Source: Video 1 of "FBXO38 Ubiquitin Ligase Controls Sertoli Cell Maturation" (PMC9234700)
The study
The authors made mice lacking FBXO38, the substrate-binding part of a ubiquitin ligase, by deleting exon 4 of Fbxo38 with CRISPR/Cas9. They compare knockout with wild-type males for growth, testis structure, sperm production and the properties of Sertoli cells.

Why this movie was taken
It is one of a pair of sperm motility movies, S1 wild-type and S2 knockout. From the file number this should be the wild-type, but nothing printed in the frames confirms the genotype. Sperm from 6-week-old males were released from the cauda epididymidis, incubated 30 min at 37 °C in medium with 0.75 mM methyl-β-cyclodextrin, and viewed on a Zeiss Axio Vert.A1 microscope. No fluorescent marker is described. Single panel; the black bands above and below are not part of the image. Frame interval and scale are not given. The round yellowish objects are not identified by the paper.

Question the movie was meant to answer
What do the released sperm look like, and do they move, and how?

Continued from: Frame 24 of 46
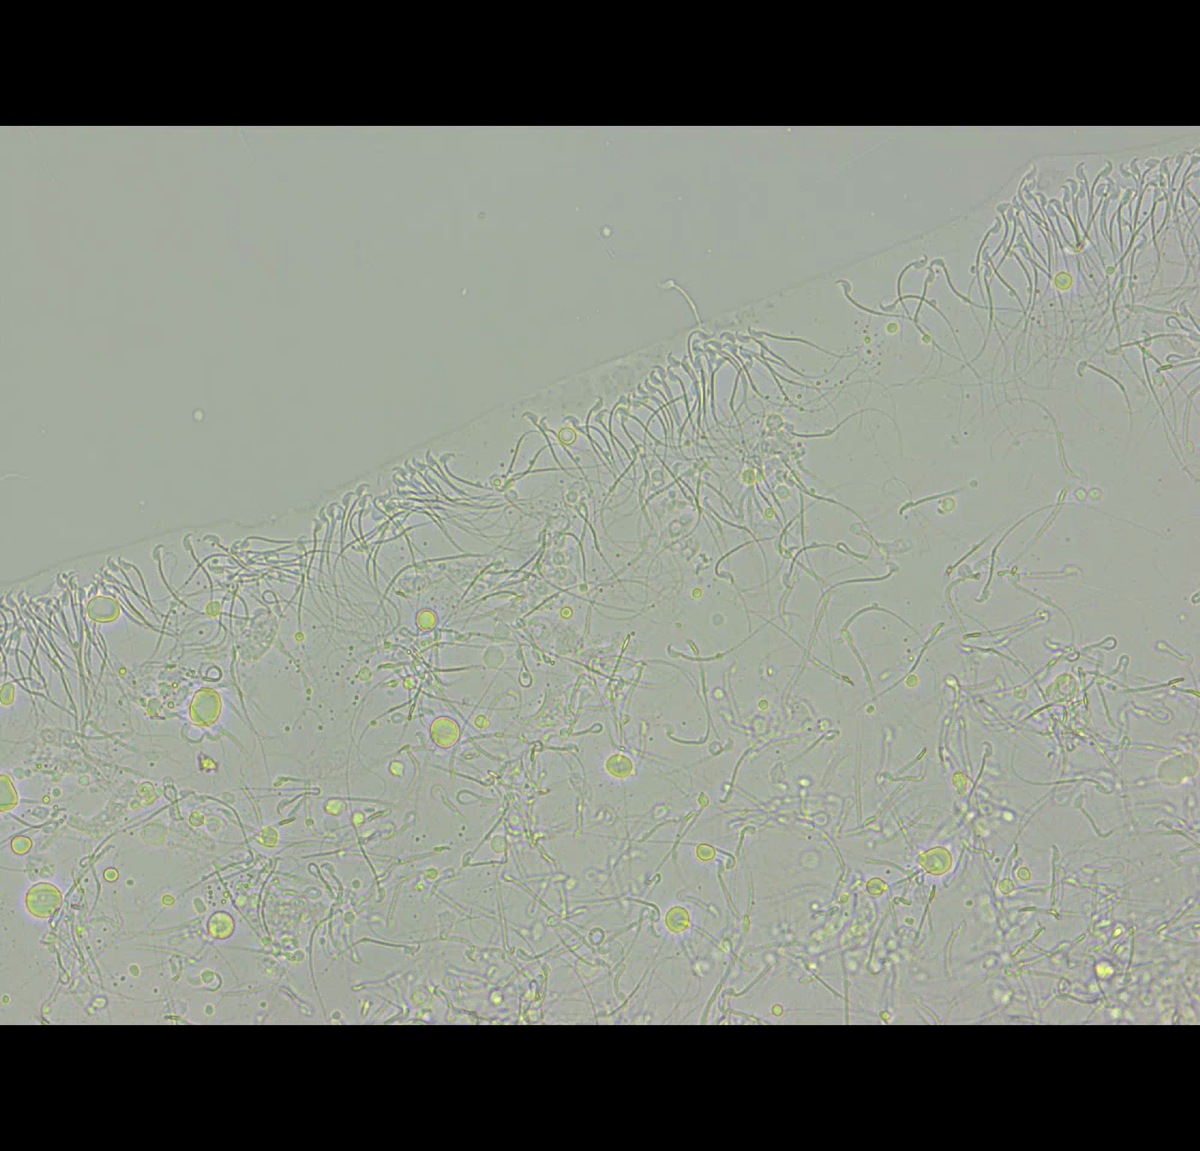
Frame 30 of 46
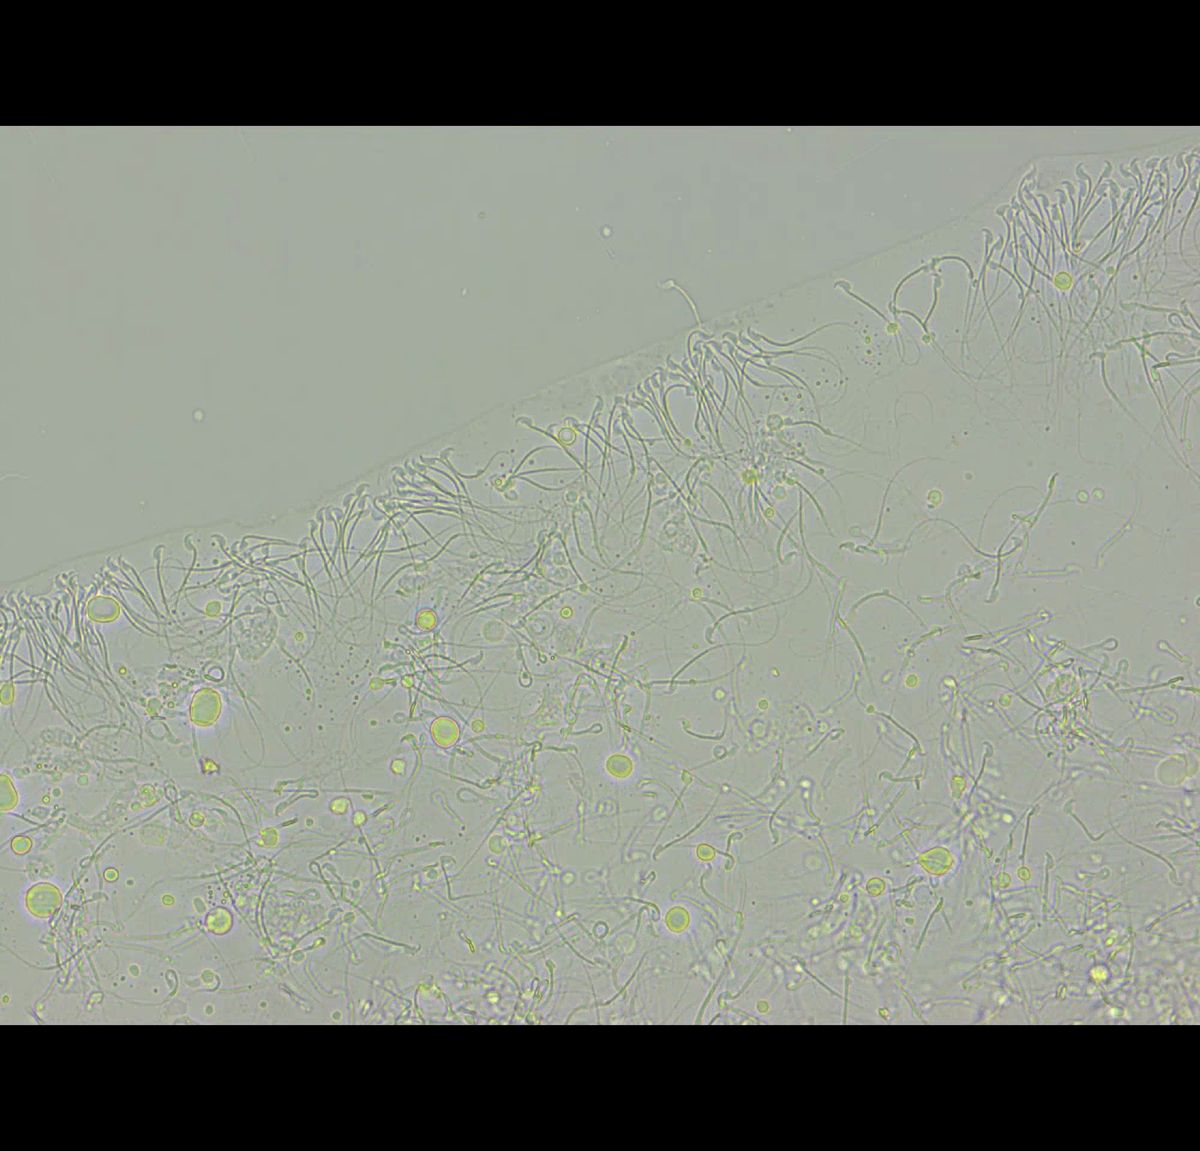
An open-area sperm is now plainly swimming forward. The cell approaching the small droplet-like body reaches it, slips past and ends about a midpiece length beyond, its bends opening into a nearly straight flagellum behind. This continues the diagonal run it was already on, so it need not have broken an attachment. A second swimmer, on a different heading, makes a comparable advance through the far side of the open area. Both cells jump several times their usual step on arriving at this frame, and slower cells change more than usual too, so the recording probably skipped time here; it is not a burst of speed.

The sperm carrying debris at its head has also moved on, past stationary flagella. The fan of tails around a nearby round body keeps its teardrop loops, so stiff or inactive flagella lie among working ones. At the border, tails still re-curve behind heads that hold their places, including the arching cells in the gap, with no crossing visible.

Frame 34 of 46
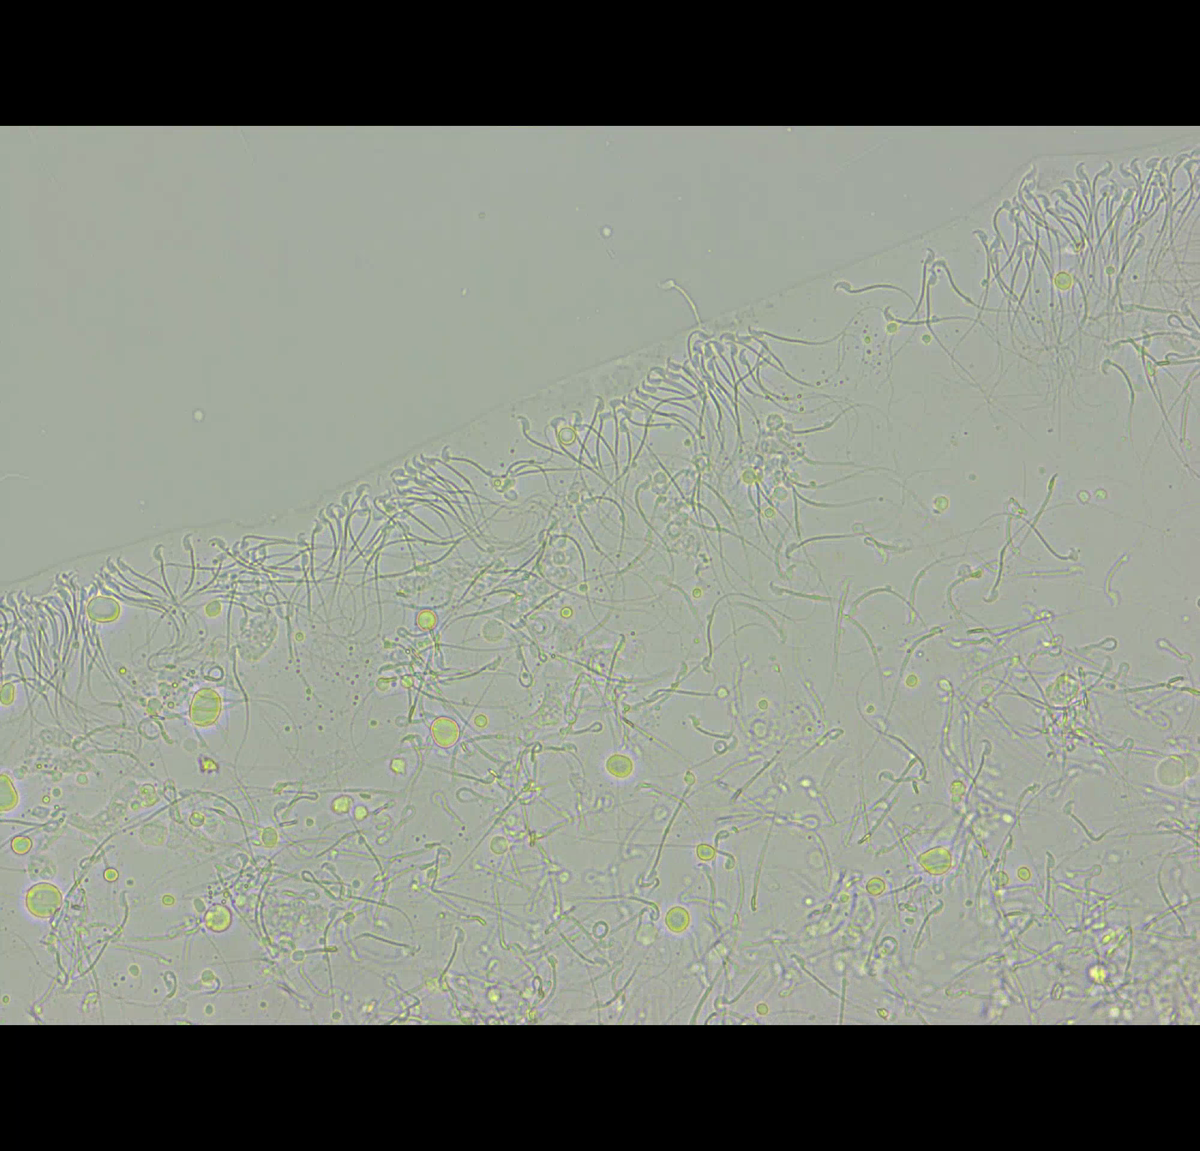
The border sperm go on cycling their flagella against the edge. Beside the large round body there, a whole group of tails splays outward, hangs inward in long curves, then splays again, while the heads keep their order. Adjacent tails share each change, which supports mechanical coupling between crowded flagella, although the beat is probably undersampled. In the gap, the sperm that joined the edge holds a high arch and then opens downward, so an arch is one phase of its beat and not a set shape.

Deeper in, some flagella straighten or fold while a teardrop loop, a hairpin and the small ring by the oval body stay unchanged. That persistence beside vigorous neighbours probably means stiff or inactive axonemes, not a medium that stops beating. The other looped sperm is drifting away from the oval body with its loop intact.

In the open area, one swimmer continues a sustained run, advancing about a midpiece length head-first with its long flagellum trailing, past cells that do not move. The cell that passed the droplet has slowed as it enters the deeper tangle. The debris-carrying sperm keeps moving too, so thrust is becoming net travel in several cells.

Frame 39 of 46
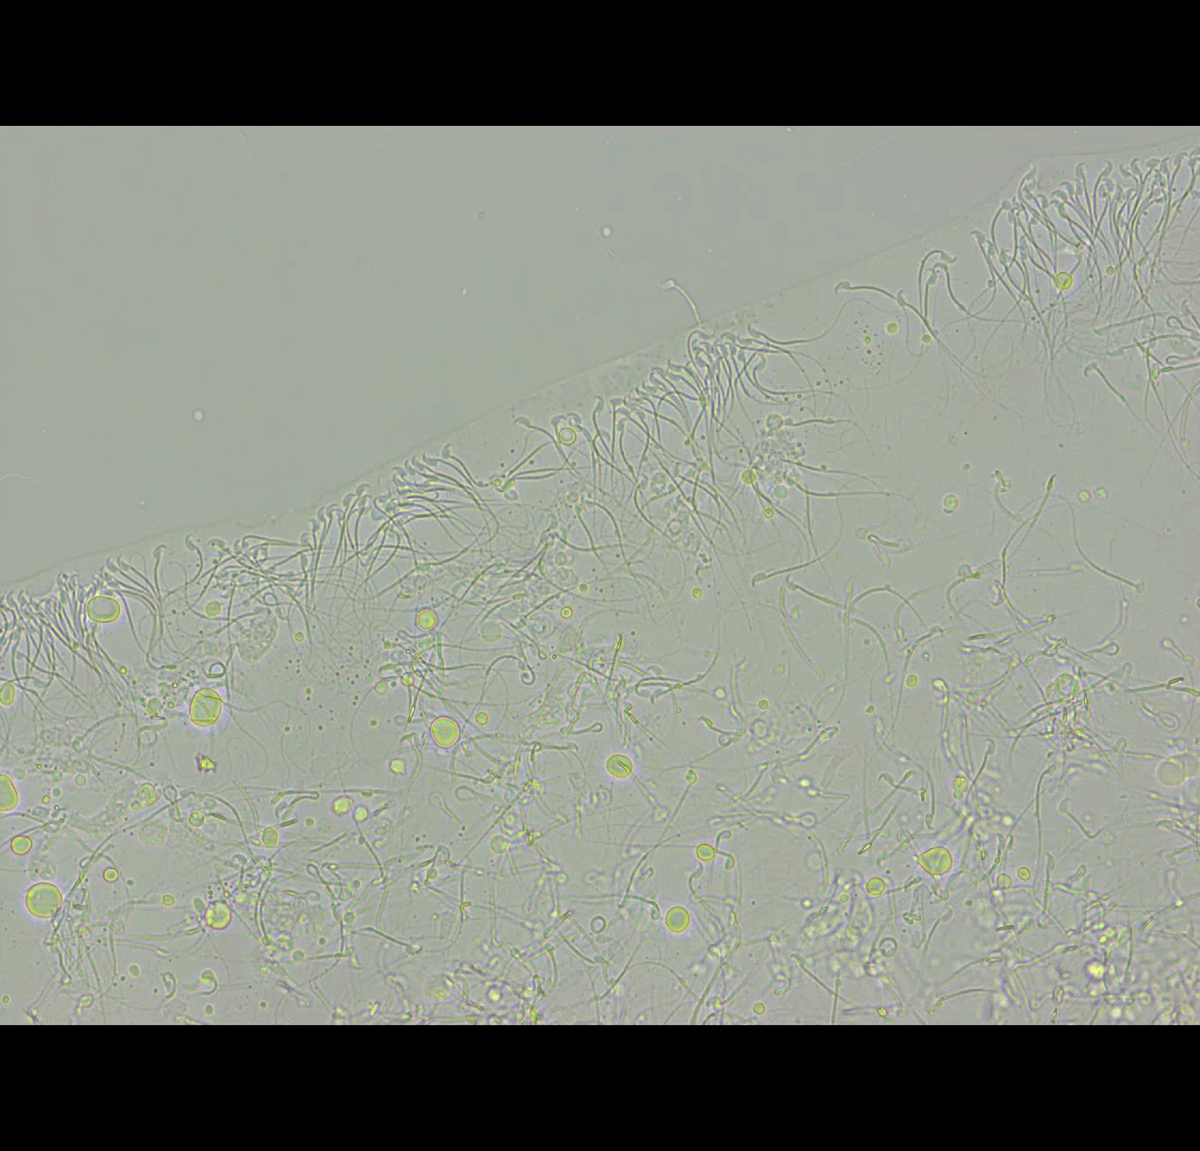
The border sperm are still beating at the same fixed front, with no visible sign of fatigue. Next to the large round body, their tails sweep aside, drop into long inward curves and sweep aside again, while the heads hold their order. In the gap, a flagellum closes into a high arch again after opening, so its axoneme has repeated that bend, as a working dynein cycle should. Its head is also edging sideways along the border, so a sperm stopped by the edge can still slide along it.

In the open area, the far-side swimmer continues its run, covering more than a midpiece length; its trailing flagellum shows the whole travelling bend as a long curve. The debris-carrying sperm also continues, but gains less than half a midpiece length, perhaps because its load adds drag. A small droplet near it shifts slightly while larger bodies stay put, perhaps pushed by nearby beating.

The ring by the oval body and several looped tails deeper in remain fixed. Motility is therefore still mixed, ranging from immotile cells to steady forward swimmers.

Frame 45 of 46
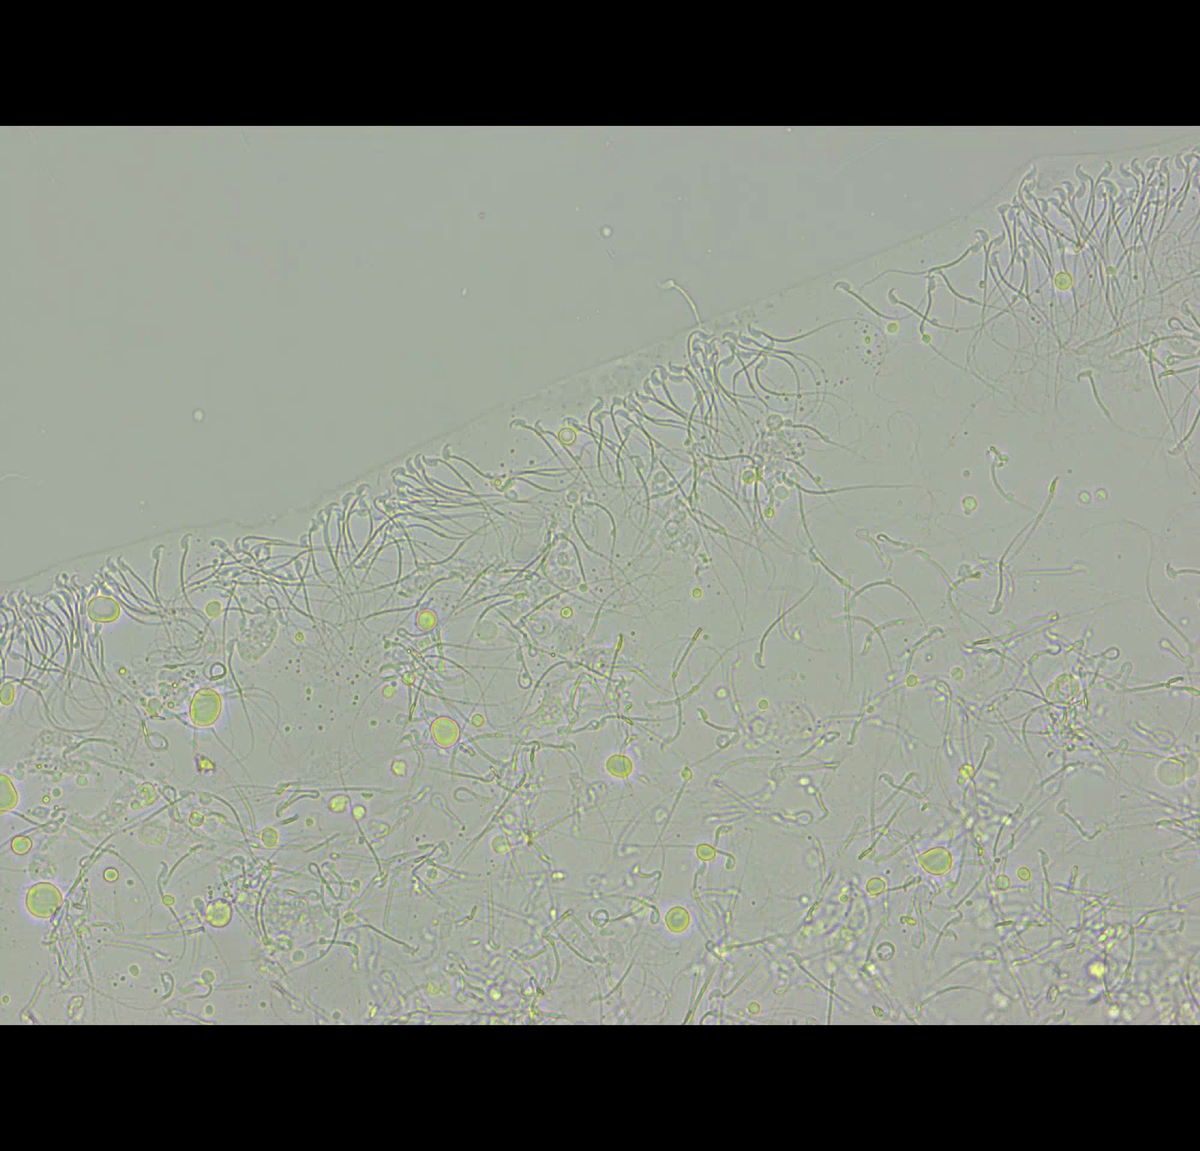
A border sperm in the gap now slides along the edge: with its midpiece arching and then opening to a shallower, kinked shape, its head passes a neighbour and joins the next cluster, about a midpiece length away. The edge therefore redirects a swimmer without stopping its motor, much as sperm follow walls in other work [PMC4876399]. Beside the large round body, tails hang inward, swing aside and curl close again behind heads that keep their order.

In the open area, the far-side swimmer completes a sustained run and leaves the field, its curved flagellum following its head out. Another head comes into view near that side, probably a different sperm entering. The debris-carrying sperm keeps advancing slowly. A small droplet near it creeps steadily one way while larger bodies stay put, probably carried by local flow from beating tails.

The looped sperm that earlier left the oval body swings its stalk and loop into a new orientation, whereas the ring still beside that body never changes. A loop can therefore move, by its own bending or by being pushed.

This male made well-formed sperm, many with working motors and some clearly able to swim progressively. Any genotype effect requires the paired movie and measured swimming speeds.

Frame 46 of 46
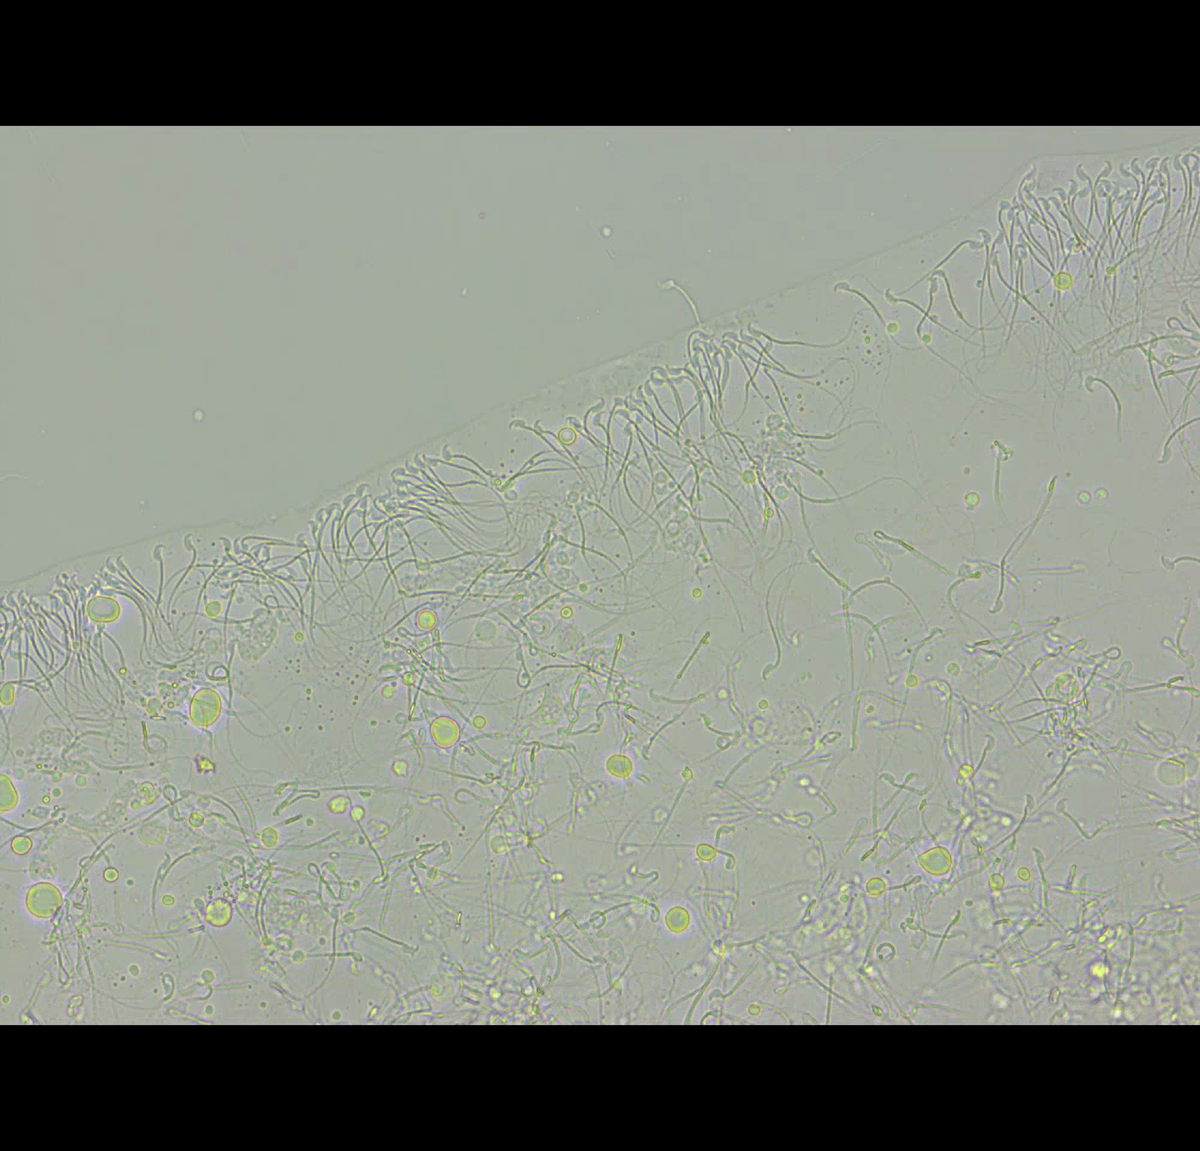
The motile sperm make large bend changes within a single frame step, so their dynein-driven beat is probably at least comparable in speed to the sampling and its true frequency cannot be read from this movie. Beside the large round body at the border, tails that lay swept aside now hang inward in long curves while the heads keep their order. One of the two isolated border sperm curves its midpiece from nearly straight, and the debris-carrying sperm's midpiece goes from curved to almost straight.

Deeper in, a flagellum lying across a small droplet sweeps clear of it while the droplet stays put, so that cell was not bound to it and local flow did not carry both. The looped sperm that left the oval body keeps its loop and stalk, now well away from both the body and the debris particle.

The ring, hairpin and teardrop loops are unchanged. The movie ends with mixed motility: fixed or looped cells, border cells beating in place, and open-area sperm that have swum progressively.

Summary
Mature cauda sperm turn ATP into flagellar bending: dynein slides axonemal microtubules, and alternating its activity across the axoneme reverses the bend. At frame 1, hook-headed cells with long flagella crowd a border, probably the fluid edge, heads outward. By frame 6, bends change and some heads advance while round bodies stay put, so these cells swim rather than drift. Open-area sperm then make sustained, fairly straight runs on different headings: about four midpiece lengths over frames 1-21, five over frames 15-33 and seven to eight over frames 12-43, after which that cell leaves the field. Others creep, and one advances slowly with debris at its head. In a gap along the border, two sperm swim up and join the edge by about frames 13 and 20, and the first later slides along it (frames 36-45). Elsewhere border tails keep sweeping while most heads keep their order and none is seen to cross. Several looped or hairpin flagella stay fixed throughout. Time is given by frame because the interval is unknown; the step into frame 30 probably skips time.

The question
The movie answers this qualitatively. Frame 1 shows that many released sperm have hooked heads and long, continuous flagella, alongside some looped or hairpin tails. Frames 6-46 show that many are motile. At least five open-area cells can be followed swimming forward, most at roughly 0.1-0.3 midpiece lengths per frame; border cells mostly beat in place against the edge, and others do not visibly move. Speed in real units and the motile fraction remain unknown. Beat frequency cannot be read, because tail shapes are largely unrelated from one frame to the next; in other work mouse sperm beat at about 4-9 times per second [PMC4354980]. Wild-type genotype is supported by the file number and supplement listing. The paired knockout movie also shows sperm beating and crowding at a fluid edge, so these features alone do not distinguish the genotypes; one field each cannot compare vigour.

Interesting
1. Border sperm line up with heads outward and keep beating there (frames 1-46). Two were seen to swim in and one to slide along the edge, as sperm gather at and follow boundaries in other work [PMC4876399]. Confidence is high for the order and these arrivals, moderate that swimming built the whole row, since flow or surface tension may have helped. Test: compare live and immobilised sperm at a fluid edge and in a sealed chamber.

2. Neighbouring border tails often curve together (frames 16 and 34), which could mean mechanical or hydrodynamic coupling. Confidence is low to moderate, because the beat is probably undersampled. Test: high-speed imaging, measuring how phase coherence changes with spacing and viscosity.

3. Teardrop, hairpin and ring-shaped tails persist beside vigorous cells, although one looped sperm slid around the oval body, swung off a debris particle at frames 23-24 and moved away. These may be osmotic or handling bends, or incomplete maturation, and a loop need not mean immotility. Confidence is high that several stay fixed, low on cause. Test: vary osmolarity, compare corpus with cauda, and add viability dye and demembranated reactivation with ATP.

